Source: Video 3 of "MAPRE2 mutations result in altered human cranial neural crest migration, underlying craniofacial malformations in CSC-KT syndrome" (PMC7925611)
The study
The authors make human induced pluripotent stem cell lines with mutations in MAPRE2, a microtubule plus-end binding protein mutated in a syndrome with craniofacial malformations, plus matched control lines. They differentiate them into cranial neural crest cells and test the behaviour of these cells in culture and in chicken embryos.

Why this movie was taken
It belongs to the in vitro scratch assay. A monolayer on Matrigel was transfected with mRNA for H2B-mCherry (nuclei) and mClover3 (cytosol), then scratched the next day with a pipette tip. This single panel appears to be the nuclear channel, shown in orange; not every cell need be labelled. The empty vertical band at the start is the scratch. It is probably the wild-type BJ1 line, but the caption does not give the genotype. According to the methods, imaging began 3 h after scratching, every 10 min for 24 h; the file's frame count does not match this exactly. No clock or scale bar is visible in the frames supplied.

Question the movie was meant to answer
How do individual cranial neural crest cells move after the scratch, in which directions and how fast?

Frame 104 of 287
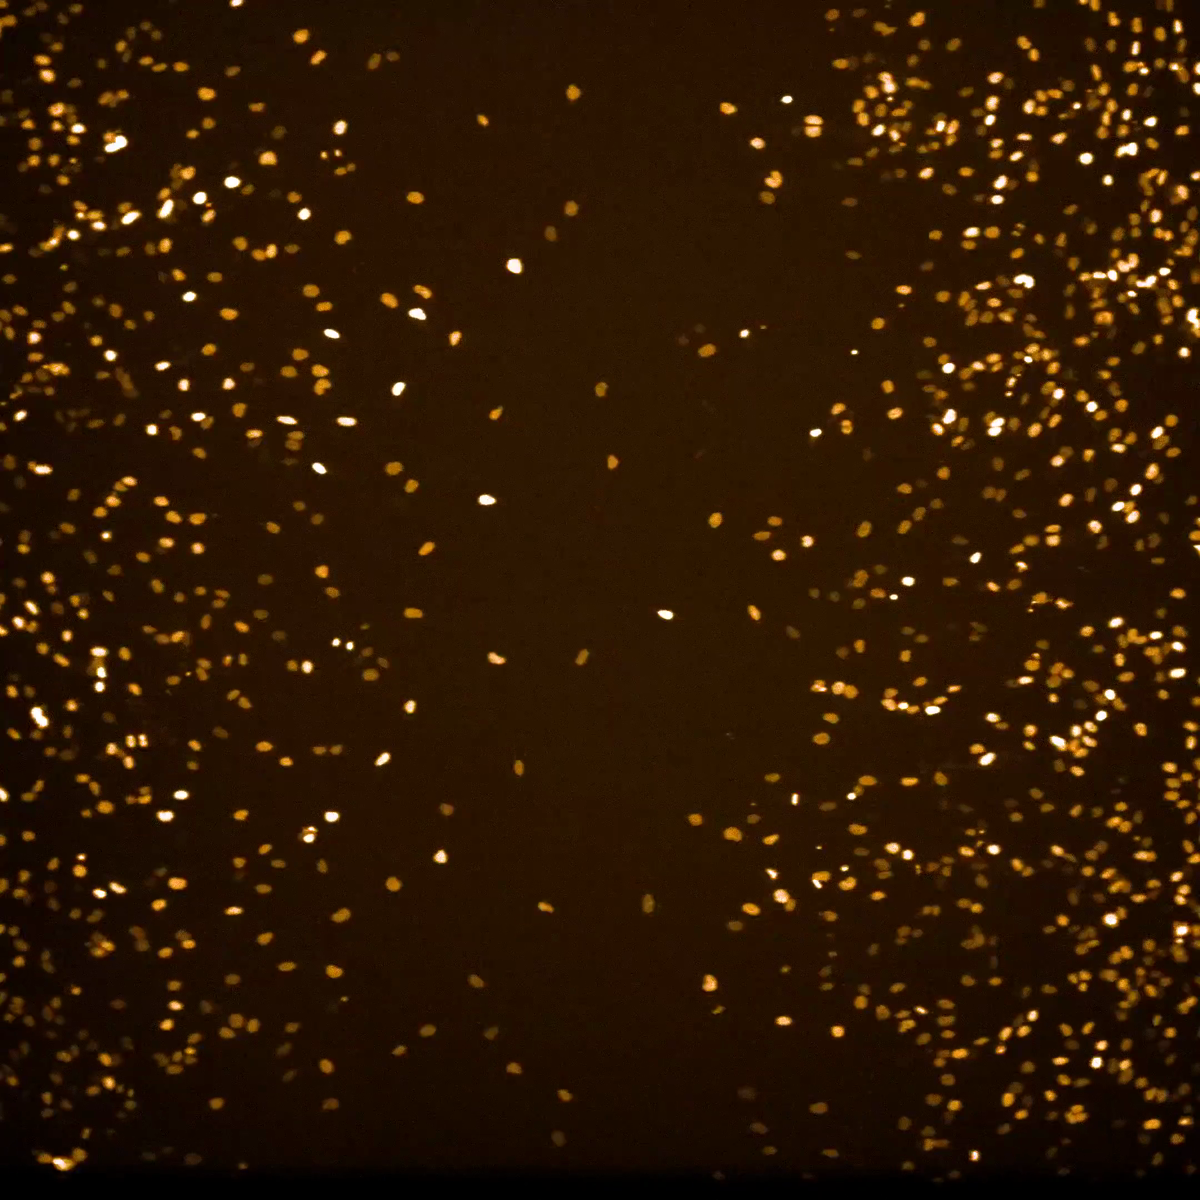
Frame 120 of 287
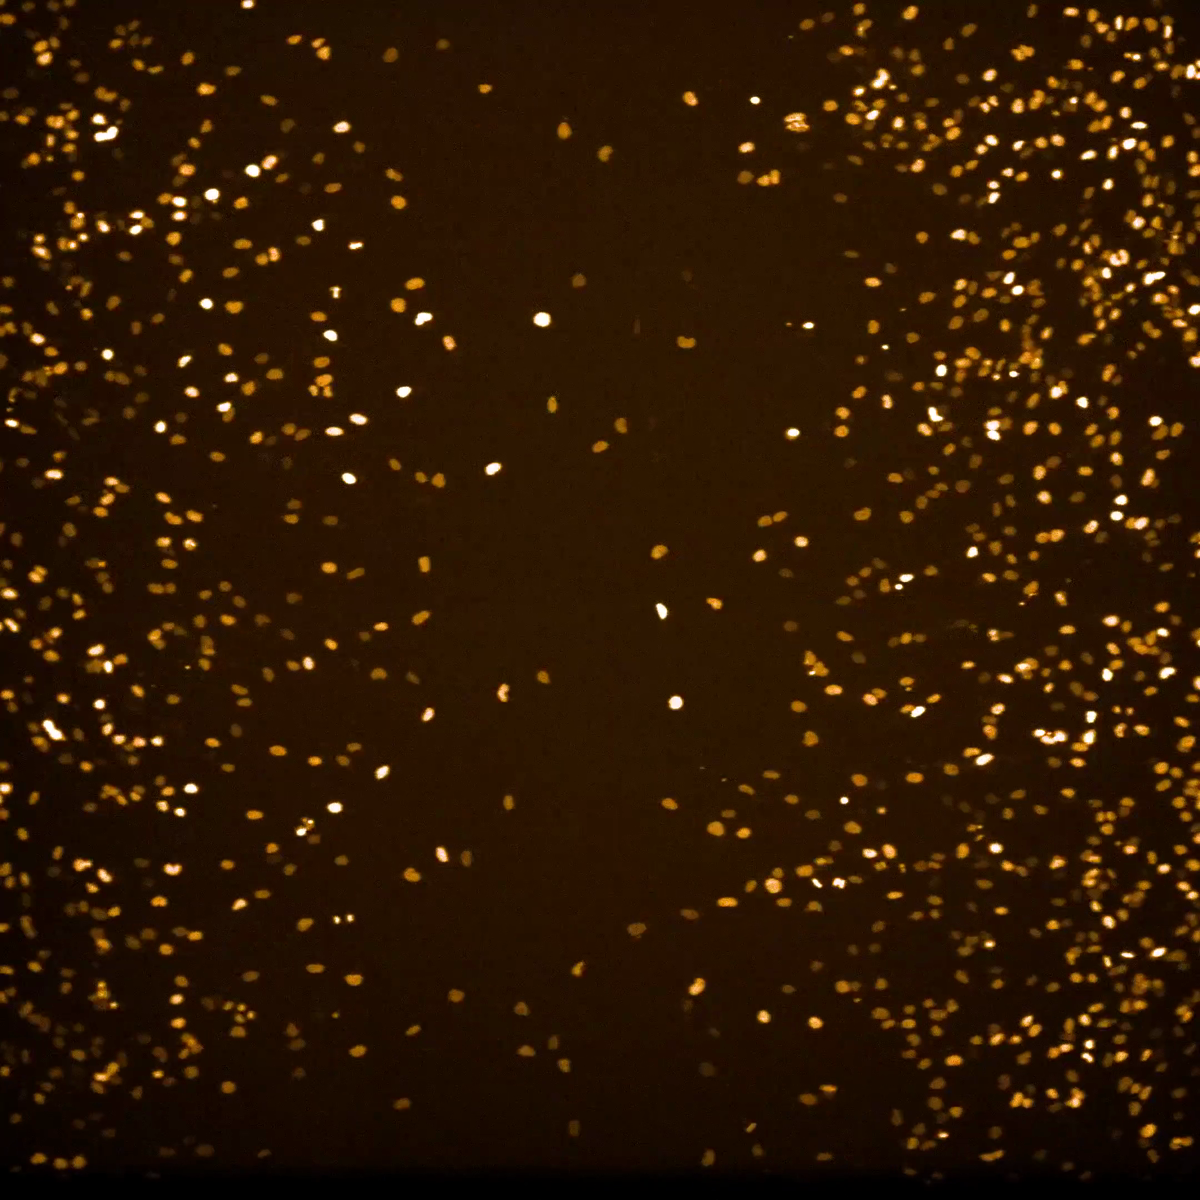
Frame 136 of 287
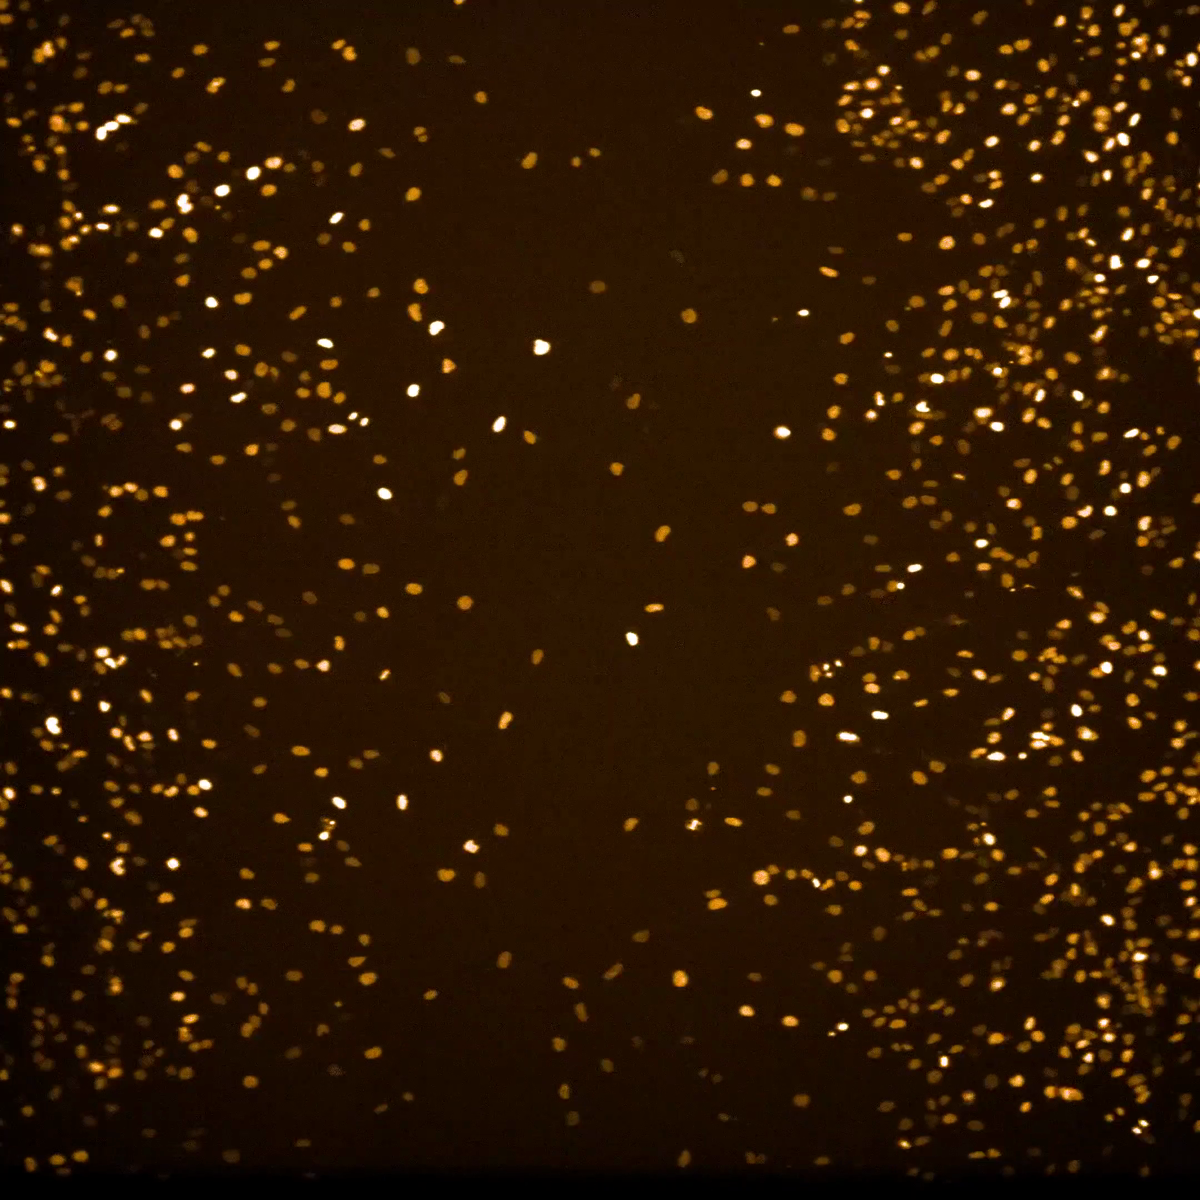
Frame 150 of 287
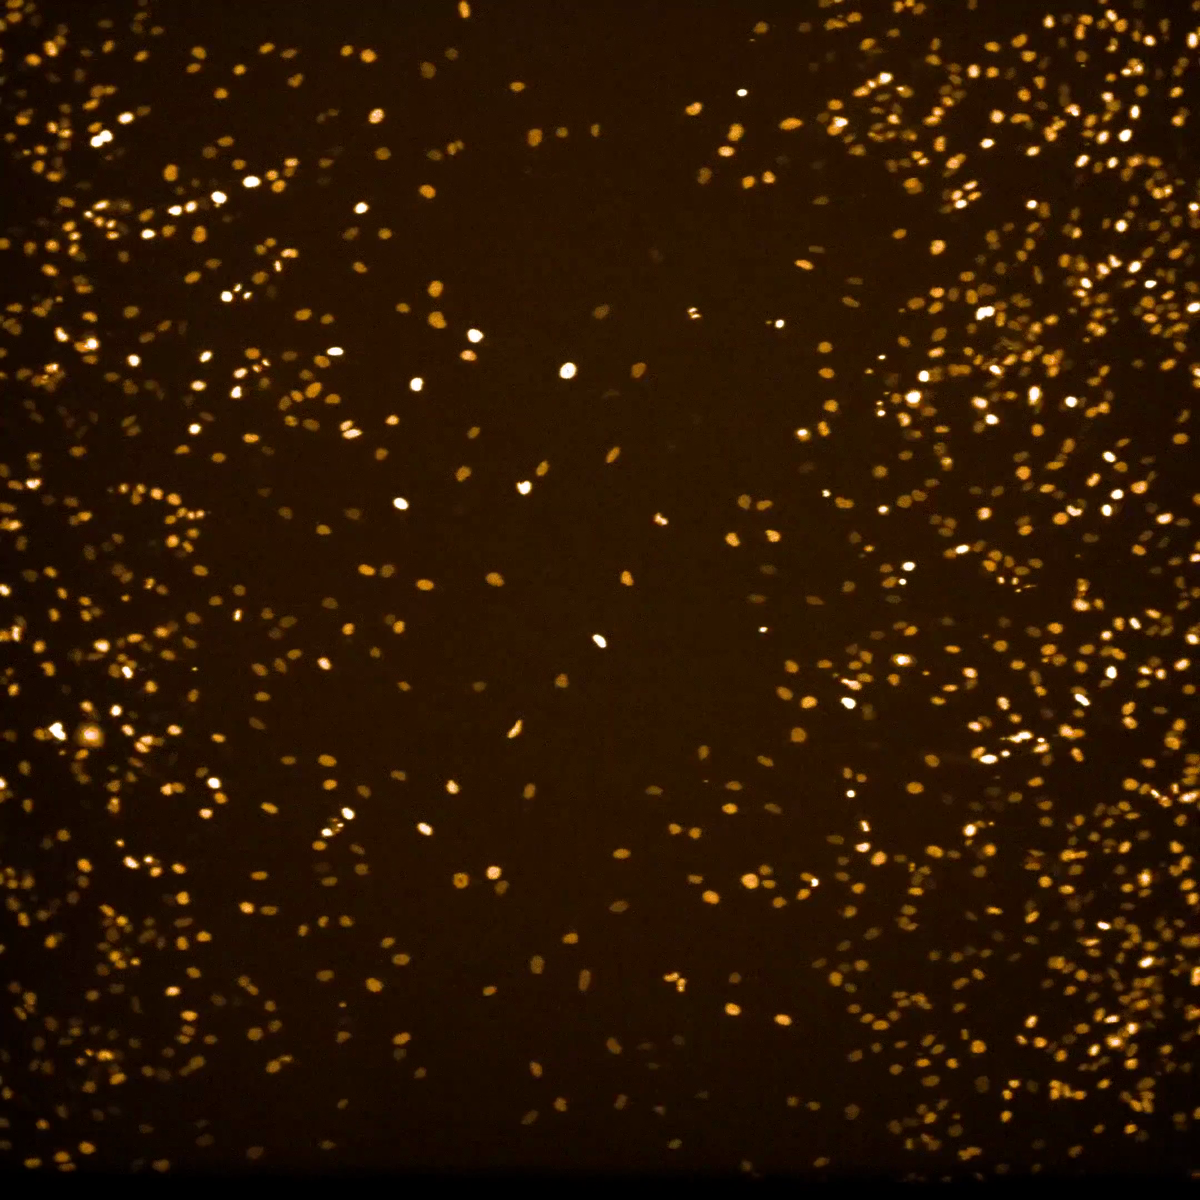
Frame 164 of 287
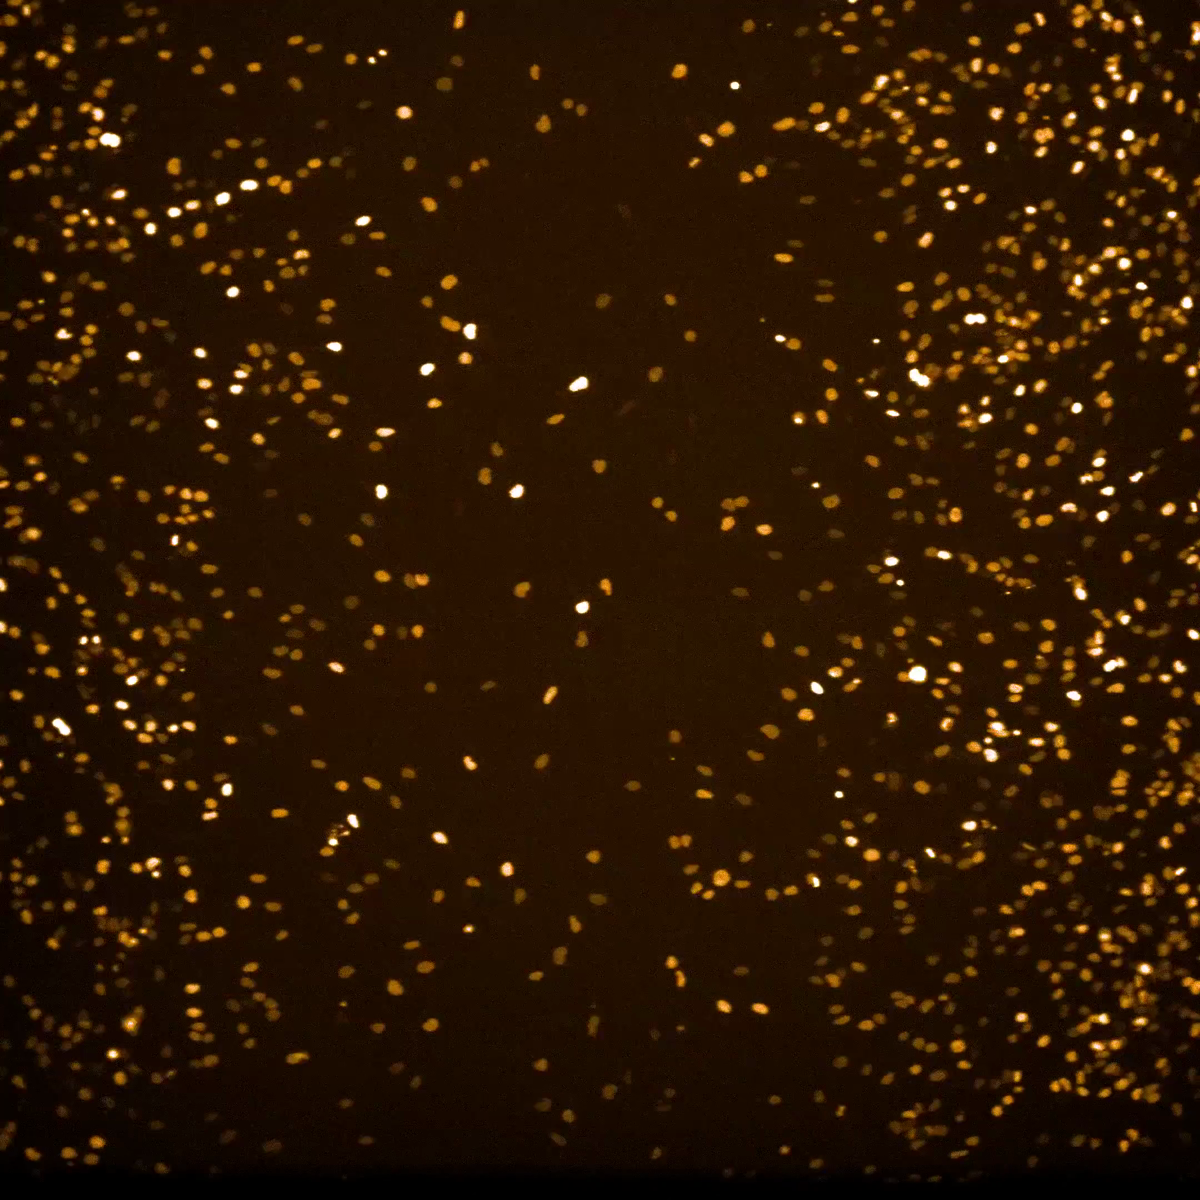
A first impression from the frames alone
Late stalling follows local cover by cells this channel cannot show, not loss of motility. Seen: many bright mid-gap nuclei shift by a length or less per interval late on, with undivided nuclei, while a few cells still gain two to three lengths. From the notes' comparison with brightfield: labelled cells on mostly bare matrix moved about 1.8 nuclear lengths per hour, against 0.7 under full cover, and label brightness explained little. Inference: the cells stay motile but are confined. A nuclear-only analysis would read this as intrinsic slowing and could misjudge a MAPRE2 genotype effect if the lines close the gap at different rates.

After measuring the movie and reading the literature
Neural crest cells slow as neighbours surround them
In one filmed scratch, neural crest cells crossing the empty band slow to less than half speed as neighbours, many invisible in the nuclear channel, fill in around them (41 of 43 cells seen both ways), but cells that keep open space slow somewhat too, so crowding is the likely main cause and not a proven one.

Two tests limit this finding. Cells that kept open space also slowed over about 4 h (24 of 30), not significantly less than open cells that became covered (29 of 34; p=0.20). And nothing shows that speed returns when space reopens: only 2-4 cells went that way, and speed did not rise where cover fell. So the slowing is real, crowding is its likely main cause, and a fading wound response remains a serious rival.

The paper's three movies are one wild-type field in brightfield, cytosol and nuclei. Each nuclear frame is written twice, giving 24 h at 10 min. I tracked nuclei and measured local cover from brightfield.

At 8-12 h, 50 open cells moved 1.74 nuclear lengths per hour and 106 covered cells 0.77. Of 43 cells seen first open and later covered, 41 were slower, but they were also older. Comparing each cell with itself while allowing for time separates the two better: going from open to covered costs 0.92 lengths per hour (CI 0.54-1.29, 159 cells), and time costs a further 0.033 per hour. Covered cells in the far sheet, 373 of them, show no decline in 24 h, so general ageing is unlikely. Late covered gap cells move almost as slowly as the sheet, 0.67 against 0.61.

Hidden neighbours matter: brightfield cover predicts speed better than labelled nuclei (R2 0.21 against 0.11), and cells with at most three labelled neighbours still split, 1.61 against 0.72. Yet a mirrored cover map correlates nearly as well by itself; the local map wins only in a joint model.

The cells are not confined. Their displacement grows with the same exponent as open cells (1.49 against 1.50), with smaller amplitude. They keep moving; recovery of early speed is untested. Signalling and simple crowding cannot be told apart.

The paper plots one mean speed per genotype from images cropped to the scratch and, where read, does not relate it to cover or time. If the cover relation is causal, closure 4 h earlier or later shifts that mean by -3% or +7%, similar to the reported Q152* effect. But slower closure would raise the mean, hiding that defect and not producing it. No mutant movie tests this.

Contact-dependent slowing is classical, and an earlier human crest study mixed genotypes to exclude density effects. What is left as new is the measurement in these cells, in one field.

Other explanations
1. Fading wound-induced activation or leader state (time since scratch, gap cells only). For: 24 of 30 still-open cells slowed; gap time slope -0.033 per h while the monolayer slope is zero; no speed-up when cover falls. Against: within-cell cover effect survives 2-h time dummies; cells still open at 3-8 h showed no clear change (11 of 16 slower, CI spans zero). About 25% as main cause; likely a real contributor.
2. General ageing, phototoxicity or medium exhaustion. Against: 373 covered monolayer cells are flat over 24 h. About 4% as main cause.
3. Front collision or position. Distance from mid-gap has no effect in the gap with cover included (-0.012, CI spans zero); over the whole field it is stronger than cover (-0.129), so position matters outside the gap. About 4%.
4. Tracking or brightness artefact. Brightness has cross-validated R2 about 0; gate clipping works against the contrast. About 2%.
5. Active contact inhibition versus simple volume exclusion: not separable here.

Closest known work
Nearest: PMC4509518 (opened), a review stating that Abercrombie and Heaysman found chick fibroblast velocity falls about inversely with number of contacts, and that contact inhibition operates in neural crest. Same relation. Left as new: a measured speed-cover relation in human iPSC-derived cranial crest, with much of the cover unlabelled.
PMC5705211 (opened): human iPSC neural crest; genotypes mixed in one well 'to exclude cell-density effects'; velocity rose over 16 h. The density confound was already recognised in this cell type; speed against cover not found in the passages read.
PMC9084912 (opened): one cancer line speeds up with density, another is unaffected, so slowing is not universal.
PMC4208362 and PMC4185435, opened: separating motility from proliferation in scratch assays.
PMC4552721, PMC5988567, PMC5536867 (abstracts only): neural crest contact inhibition.

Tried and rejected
'Confinement': no MSD plateau. Global clock: monolayer flat. Brightness: no predictive value. Exact 'return to monolayer speed': narrowed, since at 20-24 h covered gap cells are still slightly faster, 0.67 (204 cells) versus 0.61 (354 cells), p=0.007. Reopening: too few cells, no rise. Stay-open control: not significantly different from cells that became covered. Strips: cover range only 0.84-0.87, no trend. Event alignment: 10 early crossers only, and they stay faster just after crossing (1.22 versus 0.88), so it does not support an immediate stop at contact. First robustness script returned nothing and was rerun.

